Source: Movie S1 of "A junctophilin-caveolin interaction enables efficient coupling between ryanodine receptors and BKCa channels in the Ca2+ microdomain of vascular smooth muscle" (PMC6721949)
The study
The authors ask how the plasma membrane and the sarcoplasmic reticulum, the internal calcium store, are linked in mouse mesenteric artery smooth muscle cells. They look at junctophilin-2 (JP2, a protein bridging the two membranes), caveolin-1 (Cav1, which forms caveolae), ryanodine receptors (calcium release channels of the store) and BK potassium channels.

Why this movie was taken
To record calcium and a tagged protein in the same live, primary-cultured cell, bathed in 40 mM potassium. Purple dots are single molecules or clusters of weakly expressed mCherry-JP2 (mCherry-Cav1 if this is Movie S2), imaged separately after the calcium recording and overlaid. The other colours show fluo-4, brighter when calcium rises; no colour scale is given. TIRF microscopy, which sees only about 200 nm above the glass; one small field of one cell. Calcium frames were taken about 27 ms apart and playback is at half speed; the file repeats frames (about 10 distinct). Camera pixel 178 nm; no scale bar or clock is visible in the frames supplied.

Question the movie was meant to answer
Where and when does calcium change in this part of the cell, and how are those places positioned relative to the purple dots?

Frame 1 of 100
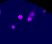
The footprint of this arterial muscle cell is at calcium rest: fluo-4 stays below the lowest level the display shows right up to the cell's curved margin, so no local release stands out, although small rises would be hidden. Beneath the plasma membrane, sheets of sarcoplasmic reticulum lie within tens of nanometres of it, and junctophilin-2 helps hold the two membranes together in arterial muscle (PMC6815135), possibly at sites organised by caveolae.

In arterial muscle generally, ryanodine receptors in the store open in clusters and produce calcium sparks. These brief, local releases open nearby BK channels, and the potassium that leaves pulls the membrane potential negative and opposes contraction. The 40 mM potassium bath should depolarise the cell to very roughly -35 mV, opening voltage-gated calcium channels, which helps fill the store and favours sparks; in a gerbil cochlear artery, 37.5 mM potassium raised their frequency from 2.4 to 3.2 per second (PMC3170618).

Sparse tagged JP2 (or Cav1) sits in a handful of discrete spots, mostly toward the margin: two isolated ones, an elongated group that is probably neighbouring clusters, and one at the cell edge. They were imaged separately, so they are a fixed map of position. Weak expression also means that unmarked membrane may still hold native, untagged protein. The test is whether calcium rises begin at these spots, beside them or elsewhere; this quiet frame cannot yet say.

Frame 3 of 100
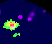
A cluster of ryanodine receptors has probably just opened in the store beneath the membrane, producing a calcium spark. Fluo-4 first rises one frame after rest, as a patch about 1.7 µm across that already touches the lone tagged spot farther from the margin. Over the next 27 ms or so the patch widens to about 3 µm and gains a high-calcium core. Calcium spreading from a smaller source would give the strong core and weaker surround, though the abrupt rim suggests a display threshold.

At onset the strongest fluo-4 lies over and just beside the marginward half of that tagged spot. The core then forms with its middle about half a micrometre from the spot on the same side, and the overlay mixing suggests that calcium over the tag itself is nearly as high. The other tagged spots stay quiet, so tagged protein marks a possible release site but does not ensure firing.

A weaker, separate patch about 1.5 µm deeper in the cell has no tagged spot: perhaps a second release site with untagged protein, or calcium from the first. Entry through voltage-gated channels remains possible, but a patch this broad favours store release.

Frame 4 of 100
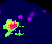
The store is probably still releasing calcium: the spark's core has grown several-fold while its width barely changes. Had the ryanodine receptors already closed, diffusion, buffering and pumping should have shrunk the core, so influx still outpaces removal there.

The core now surrounds the tagged spot instead of lying mainly on its marginward side. The change in overlay mixing also suggests that fluo-4 rose to core level beneath the spot itself. That fits release channels sitting at or very near a tagged JP2 (or Cav1) site, though position alone cannot show that the protein controls them. The next tagged spot, about 2 µm away centre to centre, stays quiet, so the signal remains local.

Weak calcium signal now extends deeper into the cell as a tongue joined to the main patch, as spread from the source would produce. The separate deep patch has changed into thin pieces near the display threshold, but they lie over the same place as before and away from the tongue. A weak second release site there therefore remains as plausible as calcium arriving from the main one.

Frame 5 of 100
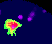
The release channels are probably still open, or closed only moments ago, because the spark keeps building: its high-calcium core has filled in and widened modestly, a smaller gain than in the previous step. Release may therefore be nearing balance with diffusion, buffering and pumping, although a saturated display could hide further rise.

The core has grown mainly on the marginward side of the tagged JP2 (or Cav1) spot, which now sits in its deeper part, with the core's middle roughly 0.4 µm away. The release cluster may therefore lie beside the tagged molecules, within the same junction, rather than exactly on them. Weaker calcium signal reaches toward the next tagged spot but stops short, and that spot stays quiet.

The tongue running deeper has become broader and more continuous with the core, as outward diffusion would produce. The detached deep pieces have vanished while the main source strengthened, which argues against simple spread from it; a brief, weak second release there, or signal flickering around the display threshold, fits better.

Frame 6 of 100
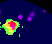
Release from the store is probably near its peak: the spark's high-calcium core keeps about the same area, while its very highest fluo-4 level fills more of it and intermediate calcium spreads around it. This is what happens when influx and removal come close to balance, with ions and calcium-bound fluo-4 moving into neighbouring cytosol. A saturated display could still hide changes inside the core.

The spread is uneven. Calcium has filled the cytosol between the core and the deeper tongue, merging the tongue into a broad shoulder and supporting diffusion as its origin. The projection toward the next tagged spot has meanwhile pulled back, and that spot remains quiet.

The core stays around the tagged JP2 (or Cav1) spot, its centre still about 0.4 µm marginward. This persistence strengthens the case for a release source within or beside that junction.

Of the new detached pieces, one lies deeper in the cell where separate weak signal appeared earlier, so it may be more than threshold noise. Those at the field's edge could belong to weak calcium signal beyond it.

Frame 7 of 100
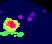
The spark is now near a plateau rather than collapsing: its high-calcium core has kept about the same area but shifted. Core-level fluo-4 has faded just deeper than the tagged JP2 (or Cav1) spot and risen on the far side, leaving the spot near the core's deeper edge, roughly 0.6 µm from its middle. Release channels there may still be opening, perhaps unevenly across the cluster, though noise and diffusion could also reshape the core. The tag still marks this release neighbourhood, but less convincingly its exact centre.

Deeper in the cell, weak calcium signal now forms a band about 4 µm long, joined to the spark's deep shoulder. Simple diffusion should fade evenly outward, so this sideways band, with a broad patch at one end, suggests weak release from additional store sites without visible tag; a small rise crossing the display threshold could exaggerate it. The end patch covers the place where separate weak signal appeared as the spark began, which makes a weak site there more plausible.

The other tagged spots remain quiet.

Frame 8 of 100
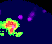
Release from the original source is probably weakening while calcium rises at a second point beside it. The spark's core has lost much of its highest fluo-4 signal and broken into patches, and the changed overlay mixing suggests calcium has also dipped beneath the tagged JP2 (or Cav1) spot.

At the same time, fluo-4 has climbed to core level in a small lobe about 0.6 µm deeper than the tag, within the former shoulder. Diffusion from a fading core should not build a new local peak, so neighbouring ryanodine receptors may have opened, perhaps triggered by the first release; a single noisy frame could also contribute. The tag now lies between the two high-calcium areas, which fits several release points around one junction.

Weak calcium signal also reaches sideways from the core to the field's edge. The deep band has fragmented, weakening my case for several extra sites along it, but its broad end patch persists and is slightly brighter. The other tagged spots stay quiet.

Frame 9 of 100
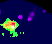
Release has probably largely stopped, and the spark is now decaying: the highest fluo-4 signal has shrunk to a small remnant, while the main patch narrows only modestly. Calcium falling faster than the patch shrinks is expected once ryanodine receptors close and diffusion, buffers and pumps flatten the local gradient; fluo-4 unbinding may lag behind the true calcium decline.

The overlay mixing shows that calcium beneath the tagged JP2 (or Cav1) spot has dropped to an intermediate level. The remnant peak lies about 0.6 µm marginward, close to where fluo-4 was strongest at onset. The main source may therefore sit beside the tagged molecules, with some channels there closing last.

The deeper lobe has lost its peak in one step, so my second release point was either very brief or noise. The deep end patch has broken up and the sideways extension has thinned, so any release there was weak. Some signal nevertheless persists at that depth, as it has in most frames of the spark, so a weak untagged site is not excluded. The other tagged spots remain quiet.

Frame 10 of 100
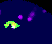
Release from the store now looks over, and the cell is clearing the spark: core-level fluo-4 has gone, and the area above the display threshold has fallen by more than half. Diffusion and buffering probably dominate this fast phase, while the store's calcium pumps and extrusion across the plasma membrane remove the rest. At 27 ms per frame, calcium has now stayed above threshold for about 0.2 s, with a high-calcium core for most of that. This is long: in mouse cerebral artery muscle, sparks mostly last about 40 ms at half height, with a slower group near 86 ms (PMC3536748). The measures differ, but prolonged or repeated opening of the cluster is likely.

Clearance is uneven. The deep tongue, sideways extension and scattered pieces have vanished, as expected for weak calcium signal slipping below threshold. What remains is an arc on the marginward side of the tagged JP2 (or Cav1) spot, whose deeper edge is now bare. The strongest readable signal still adjoins the tag, supporting a source beside it. A weaker peak about 1.3 µm to the side, where calcium was also raised before, could mark another release point; the gap between them may be noise.

The other tagged spots stayed quiet throughout.

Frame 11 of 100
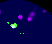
The cell is in the last phase of clearing the spark, and the only substantial calcium left is where the event began. The fluo-4 patch has more than halved again, to about 1.2 µm across, and its remaining peak has dimmed. It still adjoins the tagged JP2 (or Cav1) spot, with its brightest readable part about half a micrometre marginward, and the overlay mixing suggests that calcium over the tag has also fallen. A closed source should leave its last visible signal where calcium had been highest, so this again favours a release cluster beside or partly within the tagged junction.

The sideways arm has collapsed to a small fragment, and its weaker peak vanished in one step, so my suggestion of another release point there now looks doubtful. Two tiny specks have reappeared deeper in the cell, where weak signal showed at onset and in the later end patch. They are close to the display threshold, but their return to this place suggests either a weak untagged release site or cytosol whose fluo-4 signal rests nearer the threshold.

With so little calcium left, any BK channels the spark opened are probably closing, though the movie does not measure them. The other tagged spots remain quiet.

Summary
In arterial muscle, sarcoplasmic reticulum lies just beneath the plasma membrane. Clustered ryanodine receptors there release calcium sparks, which can open BK channels and oppose contraction. In cerebral artery muscle, losing junctophilin-2 left sparks unchanged but nearly abolished the BK currents they trigger (PMC6815135), so the junction seems to matter most for coupling. This movie shows four probable sparks at one place; it does not record channels or voltage. Times assume one 27-ms calcium frame per movie frame, with frame 2, the first rise, as zero.

The cell was at calcium rest in frame 1. In frame 2, fluo-4 rose against one tagged spot, and its core grew until about 80 ms (frame 5), so release was outpacing removal. From about 80 to 135 ms (frames 5–7), the core stayed large while weaker calcium signal spread deeper, suggesting near balance. The core broke up at about 160 ms and was gone by 215 ms, as expected once release stops and calcium diffuses, binds buffers and is pumped away. By about 240 ms (frame 11), only a small residue remained beside the tag; a trace persisted in frame 12, and the signal was back below the display floor by 300 ms (frame 13).

Beyond the frames narrated above, the same place fired again in frames 52–55, 61–69 and 98–100. The second and fourth events were smaller. The third began about 160 ms after the second ended and spread farther than the first, to about 12 µm² against 8 µm².

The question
Calcium rose repeatedly and locally around one tagged JP2 (or Cav1) spot. All four events began over or against it, and in the first the last strong signal also lay beside it. The brightest readable calcium usually lay about 0.4–0.6 µm marginward, so the source was probably next to the tag or overlapping it. The other tagged spots, the nearest about 2 µm away, never lit up in 2.7 s, even when weak calcium came within about 0.3 µm of that nearest spot's edge (frames 64–66). Tagged protein therefore did not ensure firing. The companion movie, with the other arrangement of tags, also shows two events at a single site beside a tag. Yet about 12% of this footprint lies within 0.5 µm of a tag, and four events at one place count as one site, so chance is not excluded. Nor can position show that the protein controls release.

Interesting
First, the calcium peak was repeatedly marginward of the tag. Ryanodine receptors may occupy one side of the junction, or the separately taken images may be misaligned. Confidence is moderate for the offset, low for its cause. Two-colour bead registration and super-resolution imaging of both proteins after calcium recording could test this.

Second, weak signal recurred about 1.5–2 µm deeper than the tag in most frames of the first event and again in the second and third. It appeared there alone as tiny specks in frames 16 and 20, with no spark in progress, and reached near-core level in frames 64–65. A weak release site with untagged protein is therefore plausible; brighter resting dye that crosses the threshold easily could explain the specks. Confidence is low to moderate. Raw traces, longer recordings and staining for native JP2 would help.

Third, the first spark lasted far longer than the 40–86 ms typical of mouse cerebral artery muscle (PMC3536748), and its core changed shape. Prolonged or repeated channel opening across a cluster, or two neighbouring clusters firing together, could do this. Confidence is moderate for the length, low for the cause, because the display has a floor and may saturate. Faster, unsaturated recording, with ryanodine receptor block and separately calcium-channel block, could distinguish store release from entry.

